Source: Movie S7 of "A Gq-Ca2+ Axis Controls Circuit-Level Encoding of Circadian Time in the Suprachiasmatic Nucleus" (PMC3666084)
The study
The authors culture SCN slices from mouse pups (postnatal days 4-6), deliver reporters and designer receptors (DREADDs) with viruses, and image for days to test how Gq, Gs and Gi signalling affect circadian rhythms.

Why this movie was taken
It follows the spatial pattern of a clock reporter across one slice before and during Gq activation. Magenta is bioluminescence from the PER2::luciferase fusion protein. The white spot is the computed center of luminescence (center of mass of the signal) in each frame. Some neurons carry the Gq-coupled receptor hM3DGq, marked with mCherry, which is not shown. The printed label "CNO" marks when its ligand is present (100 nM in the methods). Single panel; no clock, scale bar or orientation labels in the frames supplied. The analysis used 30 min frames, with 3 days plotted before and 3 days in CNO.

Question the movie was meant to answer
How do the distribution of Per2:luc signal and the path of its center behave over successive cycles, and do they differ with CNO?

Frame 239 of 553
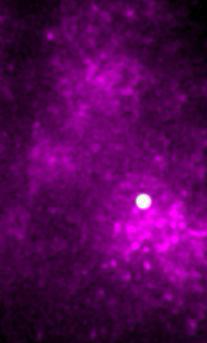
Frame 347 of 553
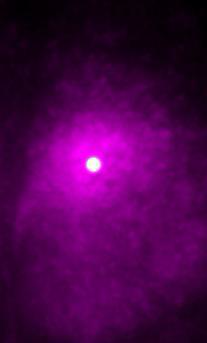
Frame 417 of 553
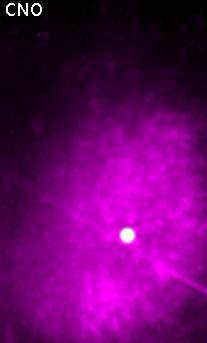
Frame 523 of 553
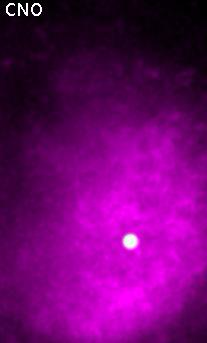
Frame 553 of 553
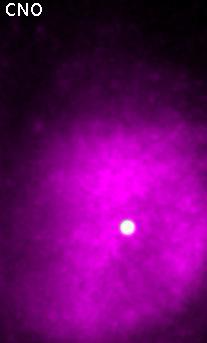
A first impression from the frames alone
Only one side of the phase gap seems to move: central tissue stays near its old schedule while the patch is delayed. Seen: before the break, central tissue was fullest near frames 13-16 and recurred about every 48 frames, which extrapolates to roughly frames 450, 500 and 548. In CNO it is strong in frames 442-458, 489-505 and 537-553, within a few hours of that schedule. The patch used to peak about 3 h after central tissue. It now peaks near frames 417-426, 474 and 521-530, about 10-13 h out. Inference: the new pattern may come from selective rephasing of one territory rather than a shift of the whole network. That could follow uneven hM3DGq expression, uneven calcium-to-Per2 coupling, or phase-dependent sensitivity (the regions were at slightly different phases at the jump). The notes describe the relative shift but not which side moved.

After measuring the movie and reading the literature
Delayed SCN patch may be a display effect
In one mouse brain-clock slice given a drug, a lower patch seems to brighten half a day late, but because each movie frame is rescaled to its own brightest tissue, a nearly steady patch beside cycling central tissue could look much the same, and this movie cannot tell the two apart.

The SCN expresses PER2 as a wave, with central and ventral tissue normally peaking within hours of each other. The first reader proposed that after Gq activation the centre kept its schedule and only a ventral patch was delayed by 10-13 h. The test this needs, regional phase on raw photon counts, cannot be run: each frame is rescaled to its own brightest pixels, and no vehicle slice or receptor map is supplied.

What is seen: in 1 slice, over 3 of 3 CNO cycles, displayed centre and patch alternate. The centre half is fairly robust. All 12 peaks (3 cycles under 4 gain choices, not independent) fall 1.3-4.4 h earlier than the seven baseline cycles predict. It is near its schedule, but not on it.

The patch half is not robust. Its shift is +7.6 to +11.4 h on share of total, about half a cycle in either direction with corner gain, and -4.4 to -8.0 h if the aggregate rhythm has amplitude 0.20. The patch amplitude passes through a minimum of 0.04 within the plausible range.

I then deleted the patch's rhythm and rescaled the frames. A false patch rhythm appeared at frame 472-473, against 475 in the movie. Its amplitude matched the real 0.147 when aggregate amplitude was about 0.12. It was too small at 0-0.05 (0.036-0.078) and too large at 0.20-0.25 (0.208-0.241). A flat patch is thus sufficient, not proven. Below that range a real late rhythm is needed; above it the patch would cycle nearly with the centre. Corner gain also leaves the patch some amplitude (0.15) and late peaks, which counts against complete flatness. Calcium desynchrony in Fig 5 keeps real dephasing possible.

My best reading, at about even odds, is a bright ventral patch with little rhythm beside a centre that still cycles. It fits the raised Per2:luc baseline and lower amplitude in the paper. Normalisation demonstrably exaggerates phase here: before CNO it stretched a 3.1 h centre-lateral gap to 10.0 h. Hamnett and colleagues offer a similar explanation for VIP-treated slices, but for the dorsal tip. Ventral-only rapid shifting is known after light-cycle delays.

The Cry1-luc movie shows no comparable jump in 6 of 6 regions, though reporter and slice differ. Movement at the frame 348 break was about 2 px. That break precedes the CNO label at 386; Fig 6D suggests ligand arrived near 348 (inferred). Receptor distribution, coupling and circadian sensitivity remain untested. The claimed one-sided delay is not established.

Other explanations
1. Real patch resetting of roughly half a cycle, centre little moved (about 20%). For: share inverts in 3 of 3 cycles; corner gain keeps a weak patch peak out of phase with the centre; Fig 5C shows individual calcium rhythms losing synchrony under Gq, some traces apparently opposed (different slice and reporter). Against: vanishes or changes phase over the plausible gain range. Delay and advance are hard to separate at half a cycle.
2. Patch still cycles weakly, nearly in phase with the rest (about 20%). For: at aggregate amplitude 0.16-0.25 it peaks at 490-494, near the centre at 498; a noise-based gain hints at large aggregate swings. Against: that gain is compression-limited; corner gain suggests smaller swings.
3. Equal whole-slice shift (about 5%). Fig 6C's aggregate runs about 6-9 h early (or 15-18 h late) in the first CNO cycles, more than the centre (eyeballed). This counts against 'centre unmoved' as a whole-slice summary, though centre dominance of the aggregate could produce it.
4. Movement or refocus at frame 348 (under 5%): about 2 px.
Uneven hM3DGq, calcium-to-Per2 coupling and phase-dependent sensitivity are untested.

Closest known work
PMC6358603 (opened) is nearest. VIP on PER2::LUC slices lengthens period, cuts amplitude, disperses cell phases and re-orients the centre of mass, perhaps partly because a dorsal tip has high baseline and very little oscillation. Same: bright, weakly cycling zone affecting the centre path. Differs: VIP rather than Gq DREADD, dorsal rather than ventral. Left as new: at most a ventral version in 1 slice, unproven.
PMC3666084 (source, opened): same manipulation; CoL compression, no regional phase shift.
PMC9543151 (passages): after a light-cycle delay, ventrolateral neurons shift quickly and most dorsal ones do not; one-region shifting is therefore known. Differs: light in vivo, single-cell data, about 5-6 h.
PMC4065364 (passages): review restating Gq reprogramming.
PMC7341843 (passages): VIP and VPAC2 cells occupy different phase zones.

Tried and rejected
Noise-variance gain: structured by compression, not trusted. Phase-correlation registration: implausible jumps, replaced by bounded correlation. One bounded comparison across different patterns (312-327 v 360-375) gave 10 px and was set aside because the patterns differ. Right-corner gain: poor aggregate CNO fit (R2 0.45); left corner drifts. Free-period fits hit the 58-frame limit for several regions, so patch periods are not used. Fig 6C was read by eye. Movie-to-figure slice identity is inferred. The single-amplitude flat-patch simulation was found conditional and replaced by a sweep.

